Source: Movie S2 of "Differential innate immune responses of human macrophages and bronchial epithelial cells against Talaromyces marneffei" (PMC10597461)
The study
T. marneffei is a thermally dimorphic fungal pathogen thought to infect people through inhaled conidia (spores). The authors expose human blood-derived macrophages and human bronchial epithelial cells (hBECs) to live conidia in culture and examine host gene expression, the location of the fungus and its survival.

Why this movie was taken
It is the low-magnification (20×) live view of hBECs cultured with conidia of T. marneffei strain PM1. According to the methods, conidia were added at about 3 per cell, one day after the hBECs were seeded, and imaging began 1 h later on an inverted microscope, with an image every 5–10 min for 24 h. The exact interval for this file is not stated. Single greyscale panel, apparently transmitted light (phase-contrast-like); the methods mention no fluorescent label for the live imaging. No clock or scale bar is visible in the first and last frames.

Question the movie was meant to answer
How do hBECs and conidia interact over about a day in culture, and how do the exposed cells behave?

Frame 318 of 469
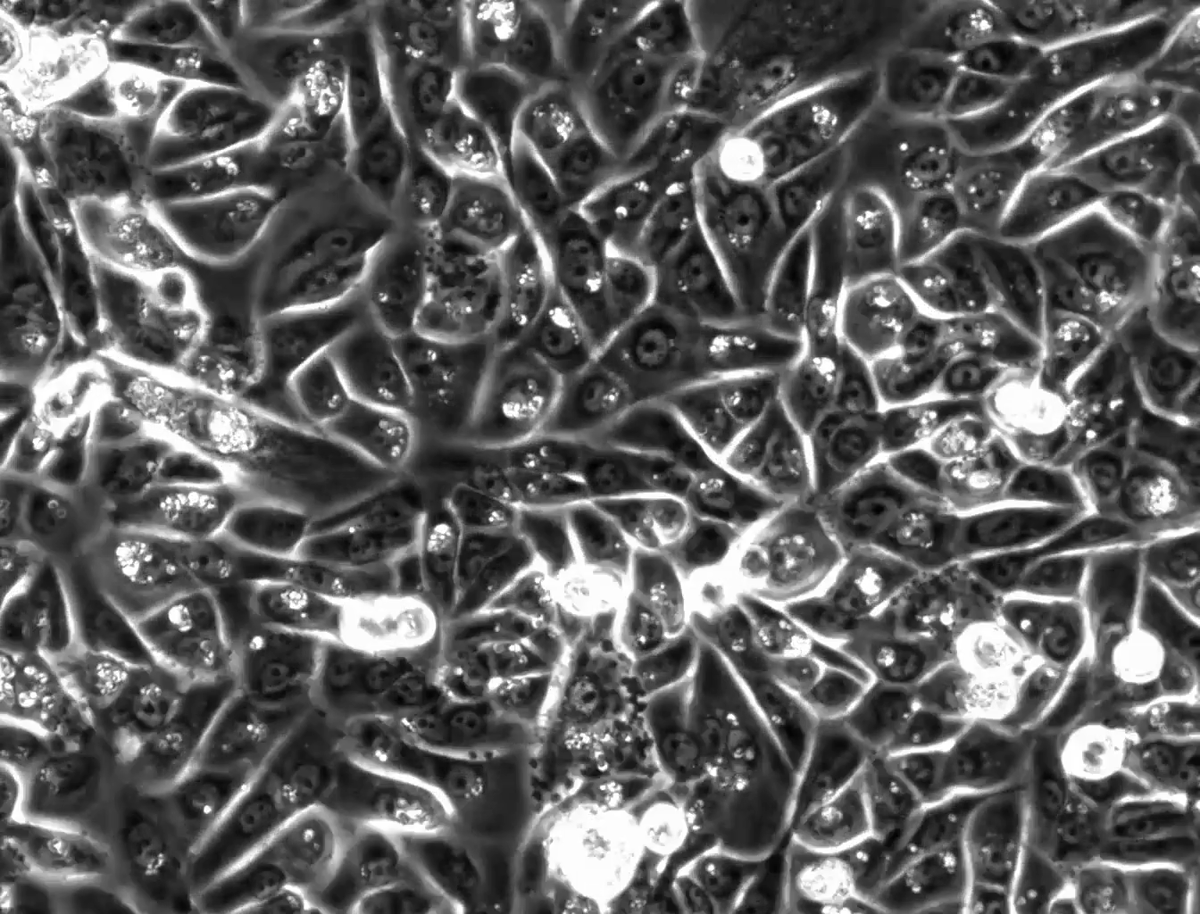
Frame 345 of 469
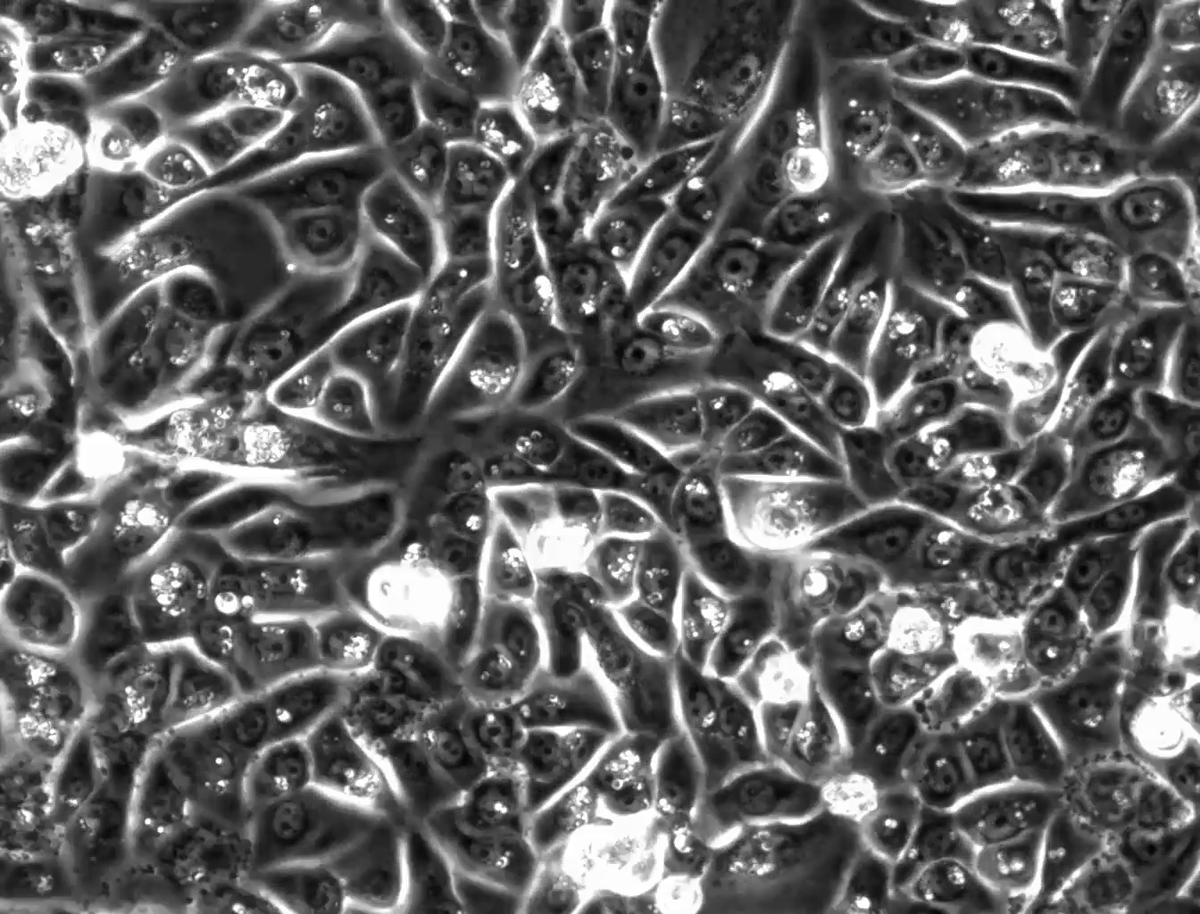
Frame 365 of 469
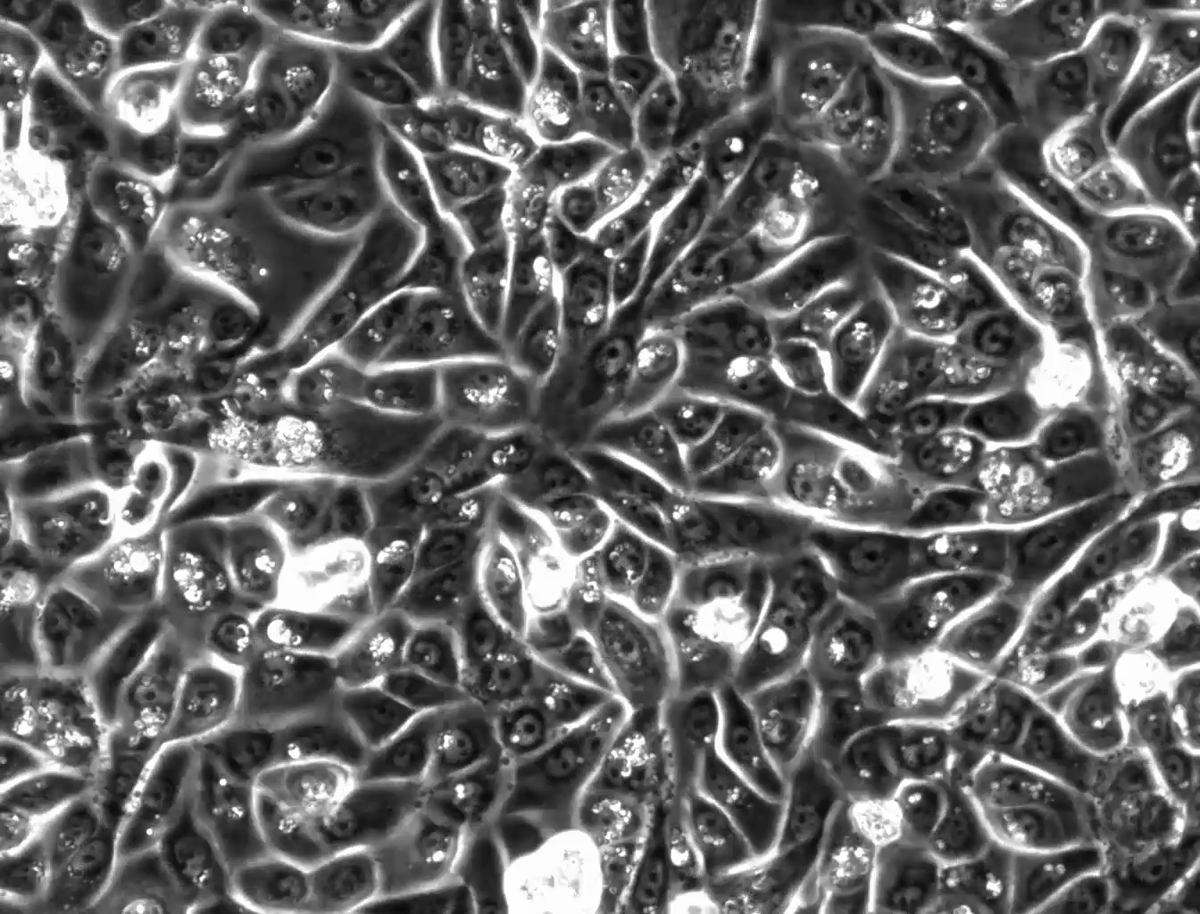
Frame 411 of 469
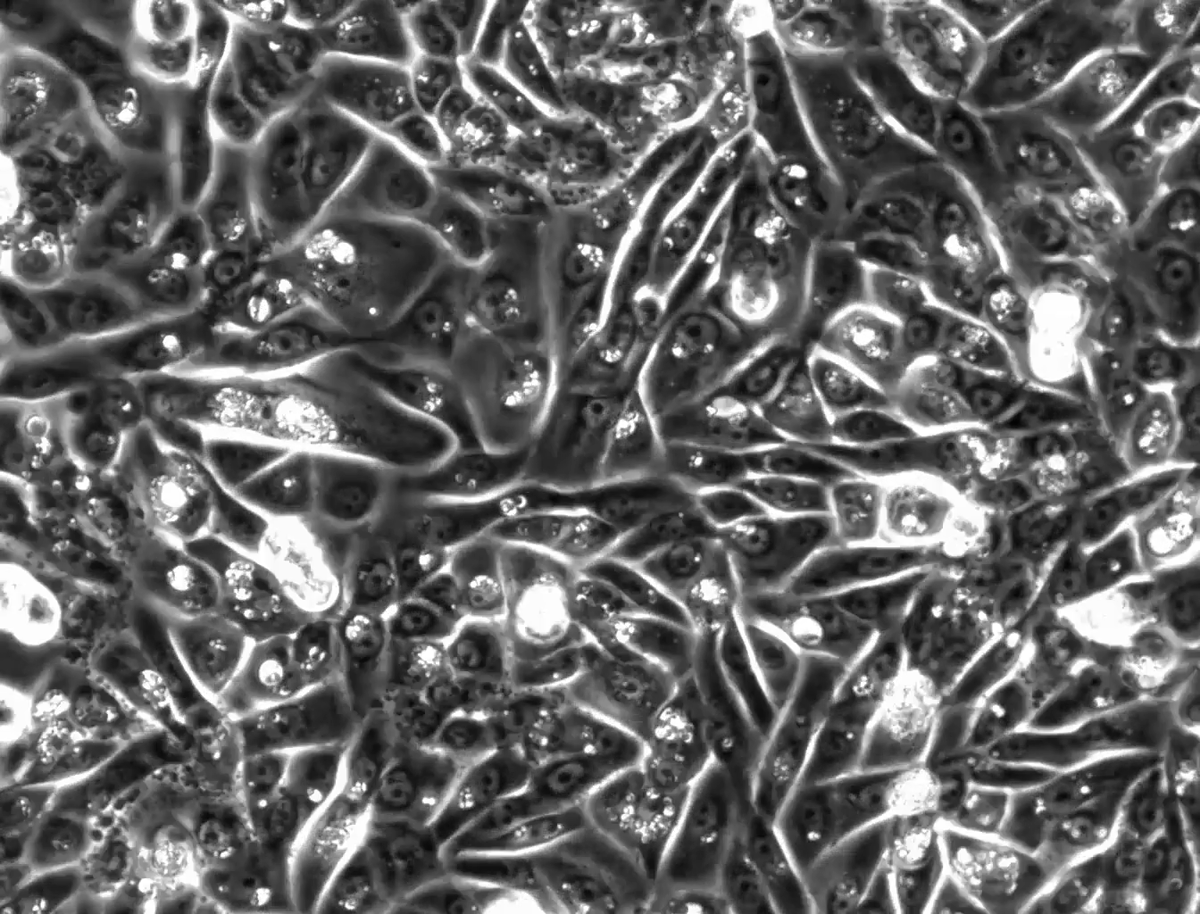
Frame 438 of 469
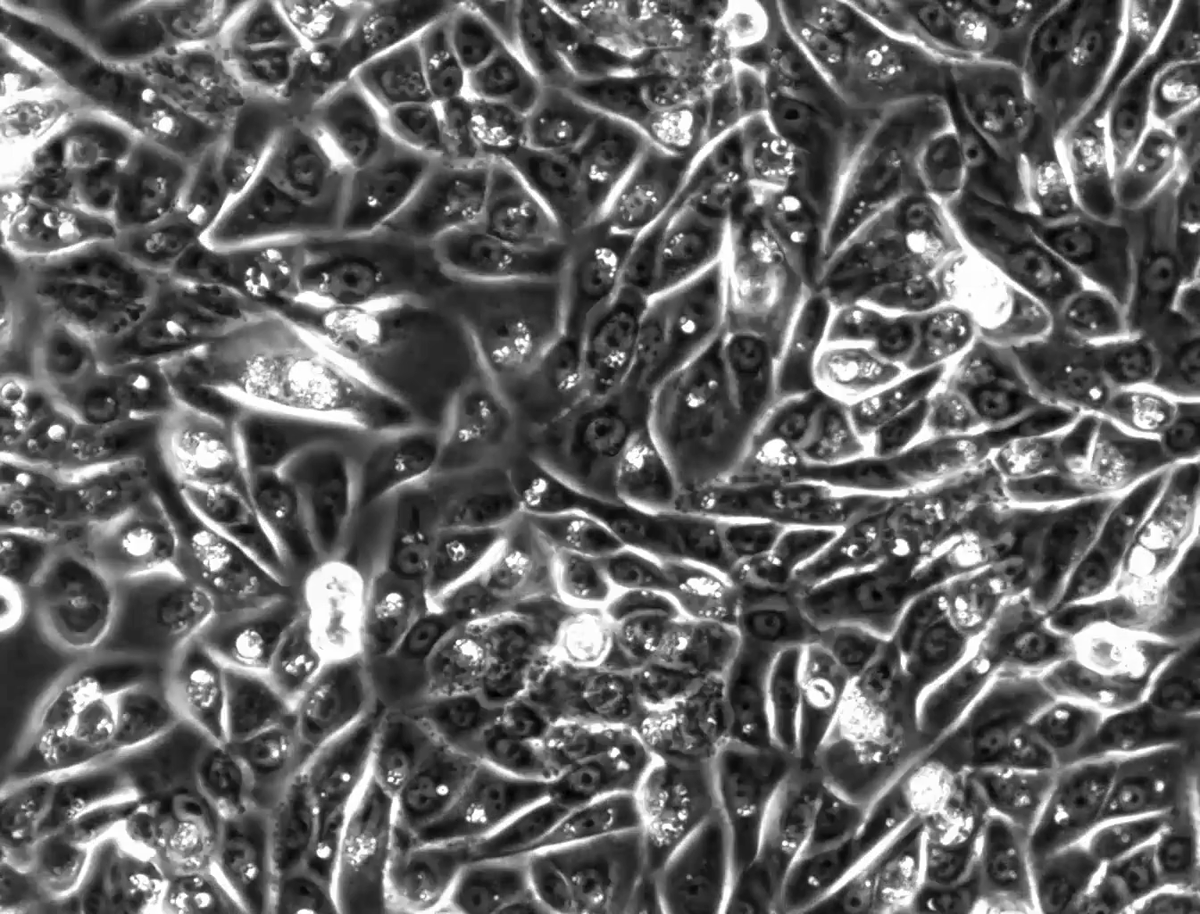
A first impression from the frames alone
Conidia-like cargo changes late from small uniform dots into larger, uneven, very refractile bodies without hyphae. Seen: small, similar dots dominate early and gather beside nuclei. From about frame 318, and strongly after 360, many cells hold clusters with bodies of several sizes, some much larger than the starting dots, and no germ tubes. Inference: spores could be swelling or converting to yeast inside cells, several spores could share a fused phagolysosome, or the host could be building refractile vacuoles or lipid around them. Established: T. marneffei normally becomes yeast-like at 37 °C, so absence of hyphae does not mean absence of growth. Focus and crowding affect apparent size.

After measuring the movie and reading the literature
Bright bodies grow in spore-exposed airway cells
Lung airway cells exposed to fungal spores accumulate large, very bright bodies over a day; in the one cell that could be followed sharply, the body was a soft pocket inflating between spores, but whether the many other bodies are the same thing is untested.

What cannot be decided comes first: no file contains a fungal or membrane label on the bodies in question, and there is no uninfected, bead or killed-spore movie. The cause and identity of the bodies in this movie are therefore untested.

What is seen is a real late change. Most cells early on hold small dots; late on, many hold smooth, saturated bodies several times wider, without hyphae. In random samples of large detections, 2 of 24 at frame 105, both in one giant cell, and 11 of 24 at frame 468 were smooth bodies inside cells (not blind). Sheet-wide counts dip and then rise, 33 at frames 151-225, 56 at 318, 87 at 468, but early clumps and cell junctions inflate the early values, and one size fraction is flat until late. The change is gradual, and the giant cell has a large bright body from frame 1. Display brightness is steady.

The sharper 40x movie explains one lineage. A thin arc links two spores, an oval with a dark interior appears between them, and it grows from 42x38 to 78x56 pixels, about 10x7.5 um, while spores persist on its rim. It bends into a bean with corners at the spores. This fits an inflating host compartment and is hard to fit to a swollen spore. It was 1 of about 6 spore-associated cells, later 2 sisters of about 7; another cell with several attached spores never showed it.

Several results limit any wider claim. At 20x only about 3-4 of 11 sampled bodies had clear spores touching them. Fig S5 shows fungal GFP bodies about 4-5 um across inside a cell, so swelling or clumping of fungus may explain some bodies, although Fig S6 does not. Cell-associated spores also appear about 10% wider with time. Debris and lipid remain possible.

The paper reports the end state: Fig S4 describes plenty of vesicle structures at 24 h, absent in its control, and Fig 6A displays the lineage analysed here while discussing division. The nearest opened study saw rare shared phagolysosomes around several Aspergillus spores in lung epithelium. What remains new is the time course in one lineage. Late coarsening is confirmed with corrections; its explanation across the sheet is open. Fluorescent spores with LAMP1 and lipid markers, plus beads and uninfected cells, would decide it.

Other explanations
1) Spores swelling or becoming yeast-like (or tight fungal clumps) for a share of the 20x bodies: about 0.2. For: Fig S5 GFP bodies about 4-5 um by eye; cell-associated outer radius about 9.0 to 9.8-10.2 px; a cruder threshold measure gave about 17.7-18.5 to 20-22 px diameter, probably inflated by bright surroundings; temperature allows yeast growth (established). Against, for the S3 body only: it appears between persisting spores, has a thin deformable rim and reaches about 10 um. Fig S6 fungal bodies stay about 2.5-3 um.
2) Swallowed dead-cell debris: about 0.1. For: many floating cells, ring bodies beside cells, and most judged 20x bodies lack obvious attached spores. Against: no capture seen in the S3 cell.
3) Lipid or other dense material not tied to a spore compartment: about 0.08. For: saturated brightness, smooth round bodies at 20x. Against, S3 only: initial dark lumen, bean shape.
4) Culture ageing, crowding or stress unrelated to fungus: about 0.05, poorly tested. The Fig S4 control lacks the bright vesicles but is sparser and its time is not given.
5) Focus or display artefact: about 0.02. Steady display; bodies enlarge over many images.

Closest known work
Nearest opened: PMC7468521, A. fumigatus in A549 and 16HBE cells: spores in LAMP-1 phagolysosomes, rarely (<1%) one large compartment around several conidia. Same: lung epithelial cell, shared compartment. Differs: fungus, hyphal germination, markers used. Left as new: the time course of a compartment inflating between T. marneffei spores, in one lineage.
PMC1988836 (opened): C. neoformans in macrophages; vacuoles growing to 10-15 um, not with beads or in uninfected cells. Differs: they follow expulsion of the yeast; here spores remain.
PMC9574045 (opened): T. marneffei conidia in separate amoeba vacuoles; no inflating compartment in the passages read.
PMC10597461 (source, opened): vesicle structures at 24 h, static.
PMC6375057, PMC8229978, PMC9783046: search result only; uptake/trafficking of A. fumigatus in airway cells, and T. marneffei conidia becoming yeast in THP-1 macrophages.

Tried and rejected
Blob counts as body counts: rejected, since 13 of 24 late and 22 of 24 f105 detections were not clear bodies (3 of the 13 unclear). Ray-based and opening-based outlines leaked into cell edges; adaptive threshold used instead, failing at f210 and f240. Fixed-threshold spore diameters replaced by half-height radii. Extracellular spores too few late in S3 (0-3 per frame) for a firm comparison; their radius also drifts from about 8.25 to 9.0 px, and one reads 9.75 at f381, so the 10% spore enlargement is itself uncertain. The claim that rim spores are general was tested at 20x and not supported (about 3-4 of 11; 20x may hide them).

